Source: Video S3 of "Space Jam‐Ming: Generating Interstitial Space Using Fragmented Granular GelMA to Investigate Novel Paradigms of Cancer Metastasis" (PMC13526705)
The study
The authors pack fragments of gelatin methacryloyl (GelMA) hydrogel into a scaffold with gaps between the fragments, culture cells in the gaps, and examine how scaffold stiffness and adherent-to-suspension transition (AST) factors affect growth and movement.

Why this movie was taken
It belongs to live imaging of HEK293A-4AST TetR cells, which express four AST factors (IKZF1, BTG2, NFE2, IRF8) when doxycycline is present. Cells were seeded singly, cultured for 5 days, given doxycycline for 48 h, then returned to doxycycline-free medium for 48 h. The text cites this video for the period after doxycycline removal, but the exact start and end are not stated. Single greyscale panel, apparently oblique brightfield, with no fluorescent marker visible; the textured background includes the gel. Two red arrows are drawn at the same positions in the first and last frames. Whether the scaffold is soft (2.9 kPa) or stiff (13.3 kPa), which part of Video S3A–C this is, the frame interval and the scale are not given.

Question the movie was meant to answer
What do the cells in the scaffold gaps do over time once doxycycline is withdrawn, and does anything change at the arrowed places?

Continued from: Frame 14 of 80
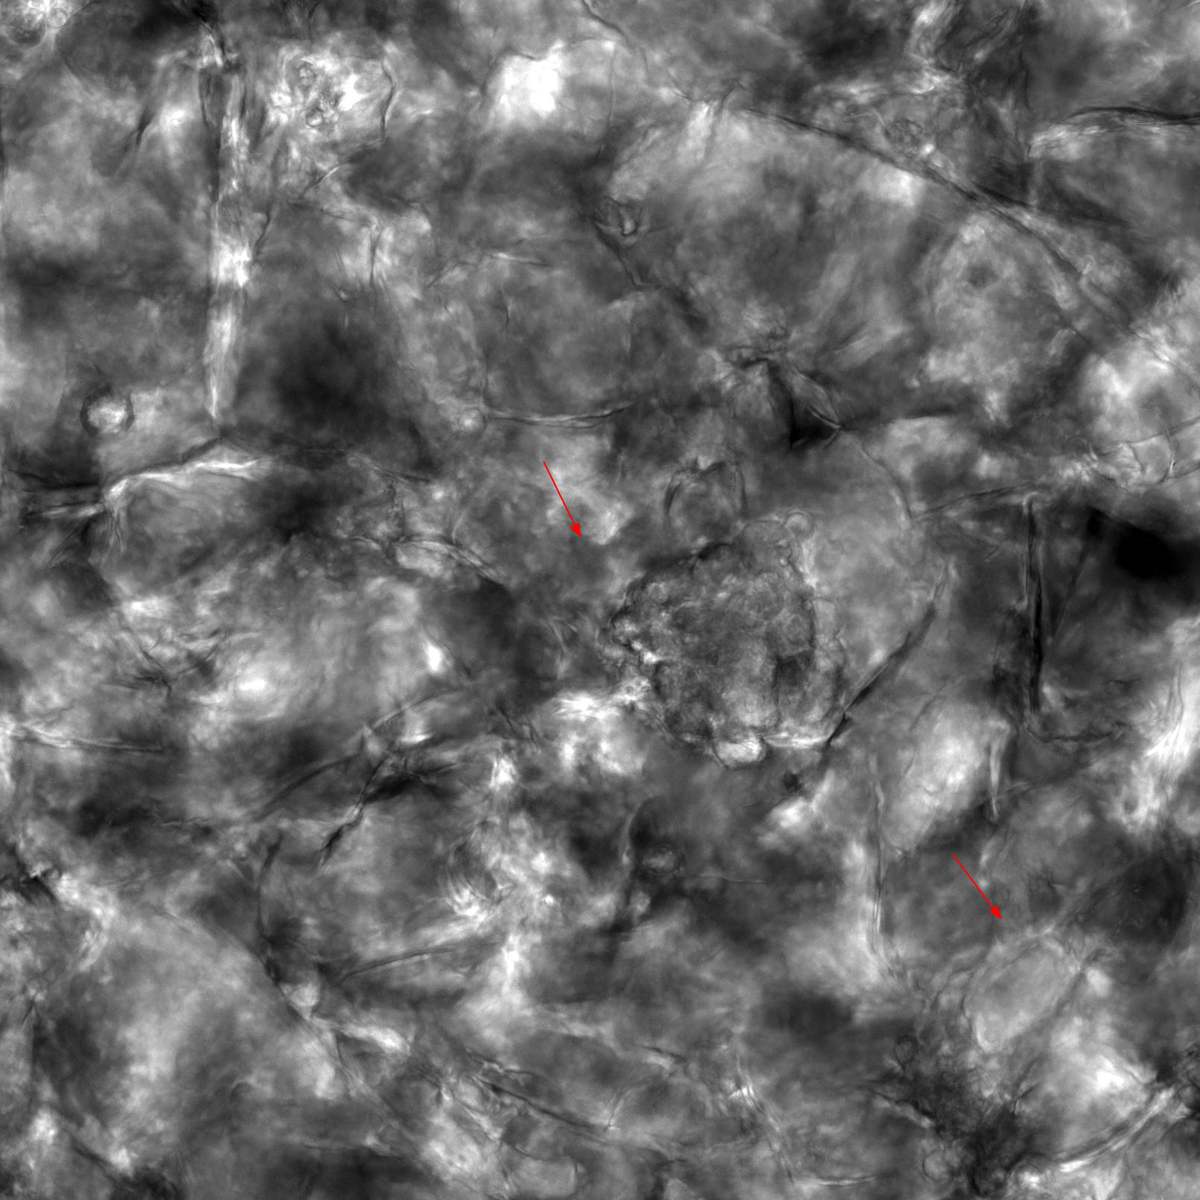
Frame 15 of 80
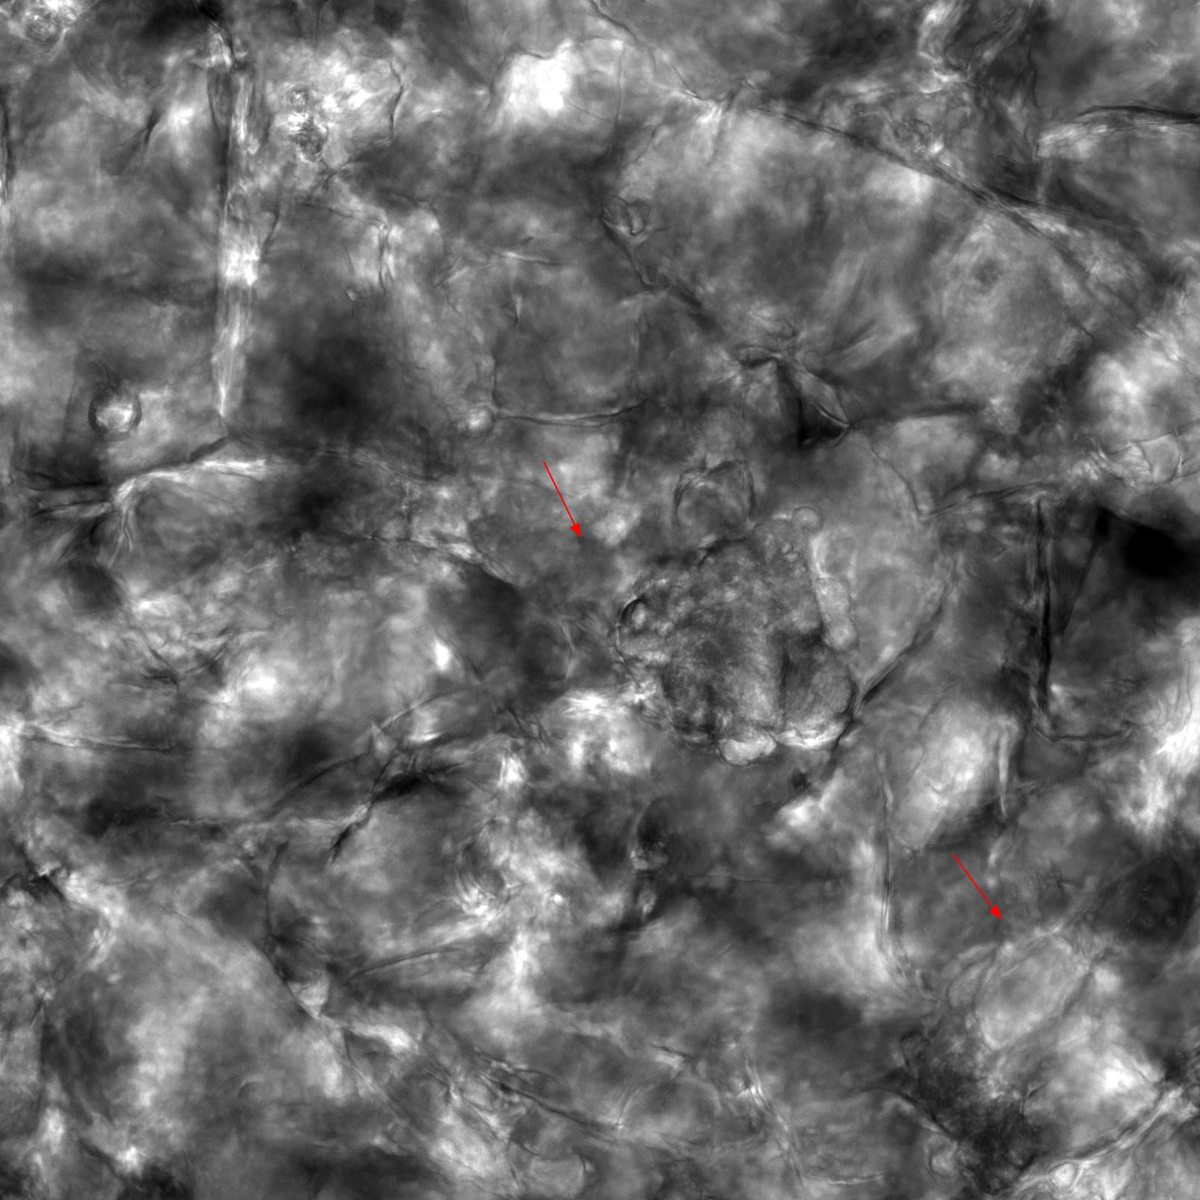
The colony beside the upper arrow keeps reshaping its margin without leaving its gap. Along the flank away from the arrow, the smooth, blunt-ended, finger-like body seen two and three frames earlier is distinct again after fading to a faint strip for one frame. It therefore did not form in this step: a surface cell or large bleb was lying there and probably slipped slightly out of focus or flattened before standing out again, a form that needs little integrin grip. On the arrow-facing edge a rounded, dark-rimmed body is also distinct again, so its earlier disappearance did not mean that cell had left. The shoulder bulge persists, and the colony shows no clear growth.

In the gap between the arrows, two small round bodies sit by a seam. The upper one lies nearer the seam than a similar body did before, even allowing for continued bed drift, so it may be a loose cell moving, though its identity is uncertain. The lone round body remains fixed relative to the gel.

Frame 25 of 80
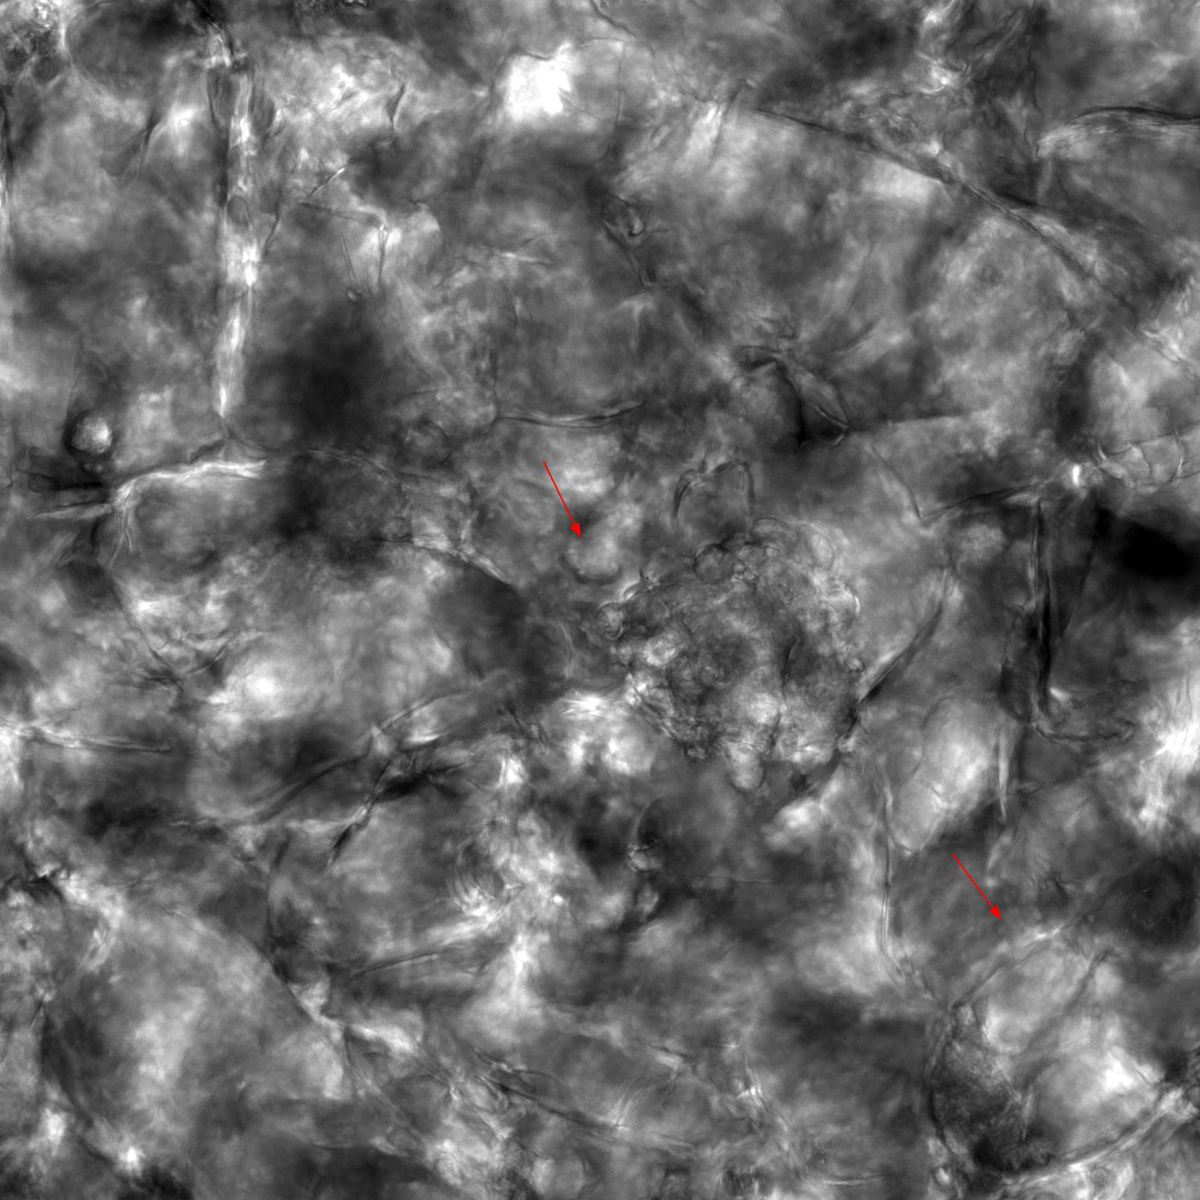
The colony beside the upper arrow turns over its surface while staying caged. The finger-like body is lost early, the shoulder bulge broadens and merges into the margin, and bright round bodies then appear along that flank. By now small knobs stud much of the edge, which bulges slightly farther into the gap. Surface cells are probably rounding and sliding over neighbours with little grip on the gel. Division could add cells and blebbing or cell death could make small knobs, but none is resolved, and part of the sharper texture may be focus.

A smooth, rounded outline emerges at the upper arrow tip late in the interval, the first distinct candidate cell there. No path links it to the colony.

The lone round body, long stationary, moves by more than half its diameter toward the nearby seam, mostly in the last step, while the gel stays put. It is therefore not fixed to the gel as it had seemed, and its round shape fits a weakly attached cell that crawled or was carried by fluid. The dark mass beyond the lower arrow looks narrower and better bounded.

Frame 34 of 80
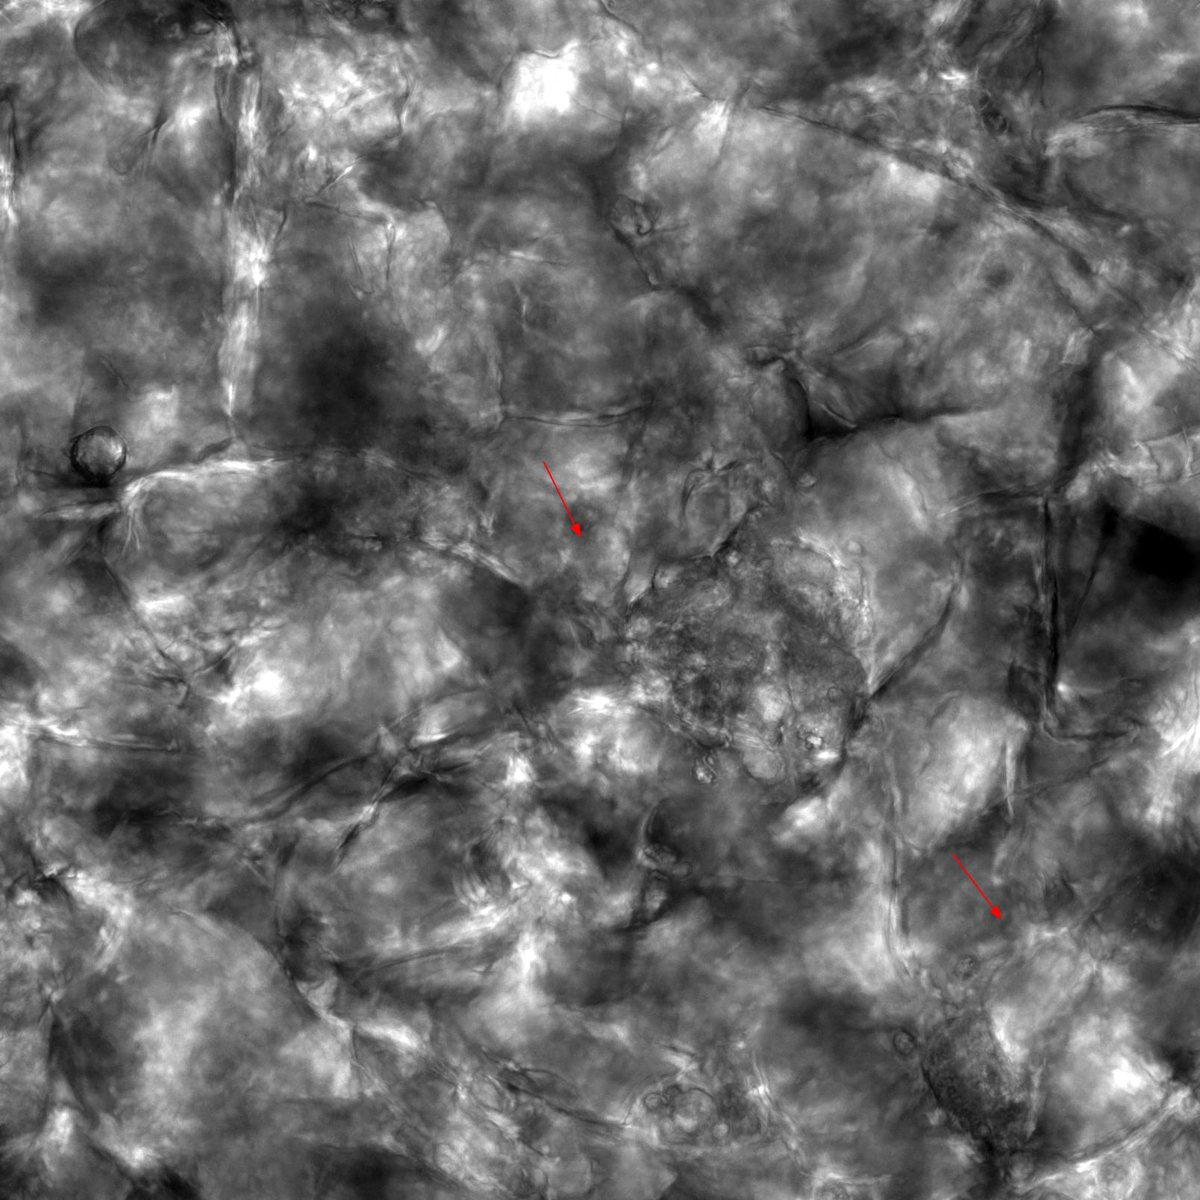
A small round cell or large fragment leaves the upper margin of the probable second colony and heads toward the lower arrow. Its outline first stands out at that margin (frame 31) and then advances by a little more than its own diameter in the last two steps, while the gel beside it stays still. It stays round and granular, as expected of a weakly gripped cell pushed by cortical contraction or carried by fluid, and it is narrower than the loose cell by the far seam, so a fragment is not excluded.

The loose round body near the far seam makes one further short move early in the interval and then stops against the seam. It stays round, so this looks more like settling or being trapped than spreading with recovered integrin grip.

The caged colony keeps remodelling. The fine knobs give way to larger smooth lobes on the flank away from the arrow, while small, sharply refractile round bodies appear at its lower edge late on. These could be rounding cells, blebs or fragments of dying cells, and none is seen leaving. A group of round outlines appears below the gap between the arrows. The outline at the upper arrow tip is lost, with no visible path.

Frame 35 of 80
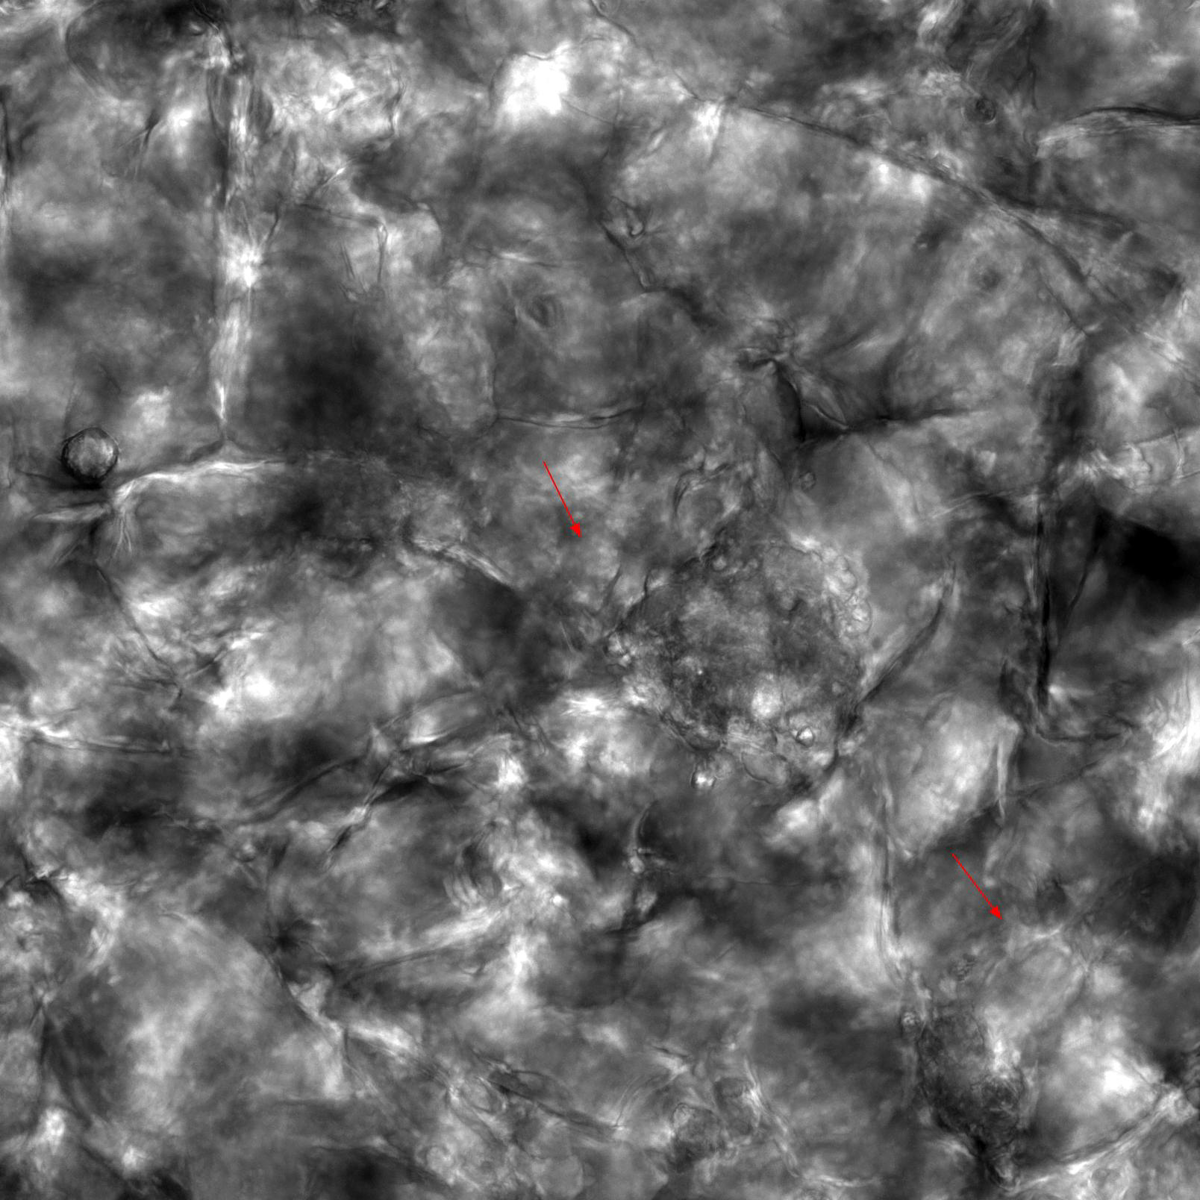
The scaffold and its cells mostly hold their arrangement over this single step. Fragments, colony and the round body by the far seam all shift together by a similar small amount, so this is bed or stage drift. That body stays round and keeps its place against the seam, with no sign of spreading. The small granular body that left the second colony also pauses, still short of the lower arrow tip.

The caged colony's edge again reads as many small, bright round bodies, clustered on the flank away from the arrow and newly distinct on the arrow-facing side. The refractile bodies at its lower edge persist and look brighter, so they are probably real rounded cells, blebs or dying fragments rather than flicker. A small focal change explains part of this, and the smooth lobes seen earlier may partly reflect focal depth rather than remodelling.

Neither arrow tip gains a distinct cell, and no detachment is visible.

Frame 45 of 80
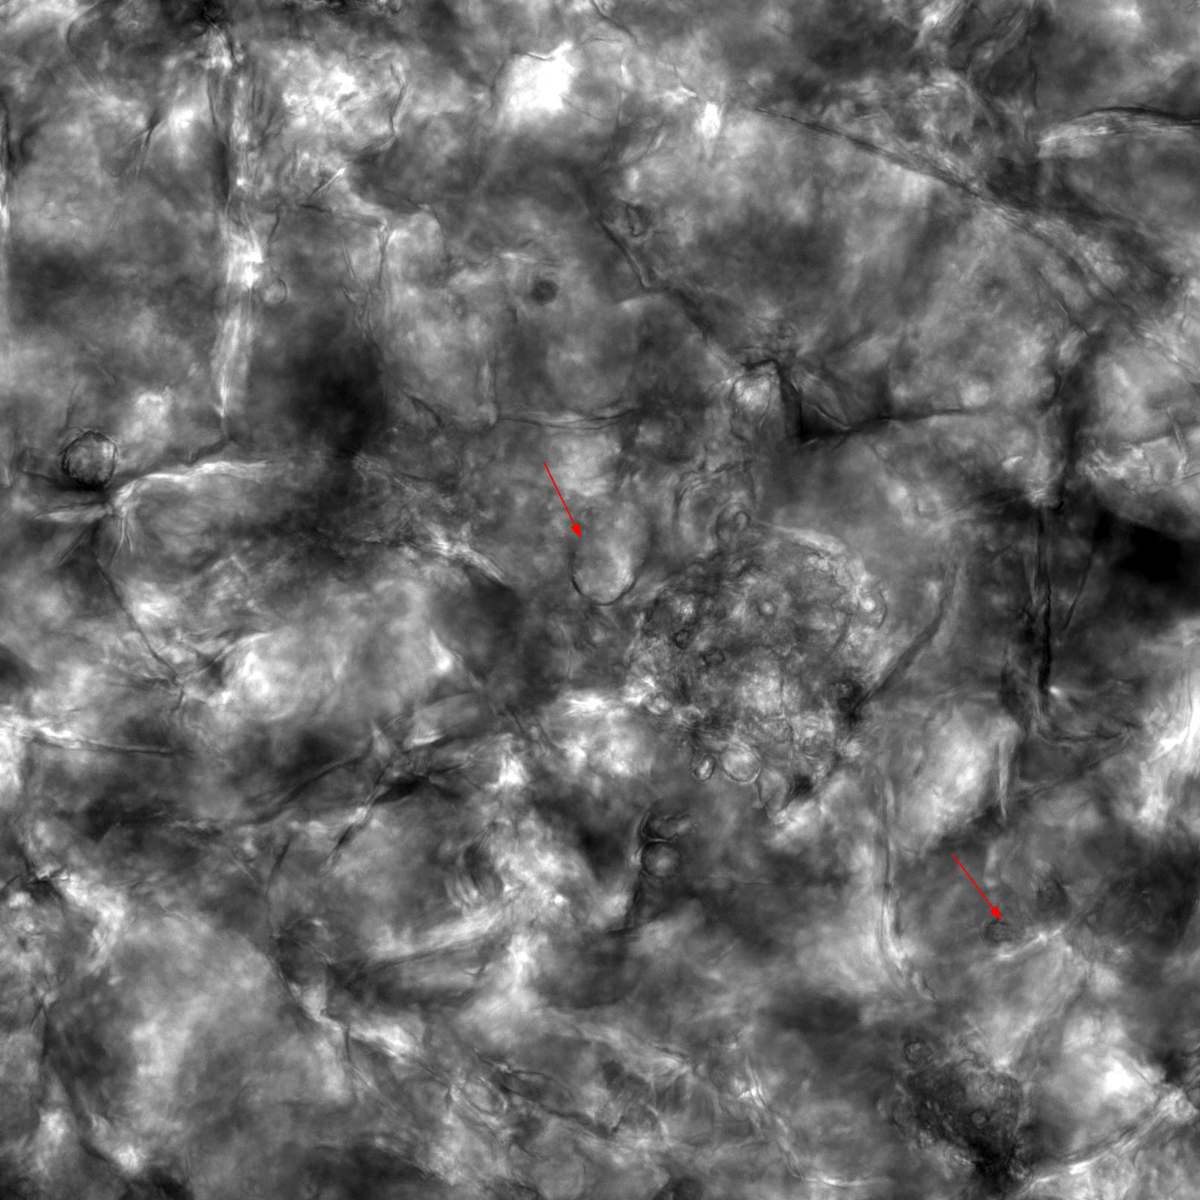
Two loose cells probably change position in the gaps, one toward each of the scaffold's free spaces. The granular body from the second colony first slips back slightly, then a similar body stands beside the lower arrow tip (frame 38) and stays there to the end, growing rounder and clearer. The last jump is about two of its diameters in one step, so its identity is likely rather than proven. Above the caged colony, a narrow, elongated outline lies in the gap toward a seam junction (frames 35–39); an oval, granular body wider than the other loose cells is then distinct there, clear of the colony's edge, and in the last step a round body lies about one cell diameter nearer the junction. Weak integrin grip with an active cortex would let cells slide this way; release from the colony is possible but not seen.

The colony loosens at its surface without leaving its gap. Fine knobs give way to larger, smooth round outlines, one bulging from the flank away from the arrow and partly drawing back.

A smooth, blunt lobe emerges again at the upper arrow tip and persists. It is clearly wider than a single loose cell, so a large protrusion or a boundary of the gel gap is as likely as one cell. Late on, a round body becomes distinct at the seam between the arrows. The body trapped at the other seam stays round.

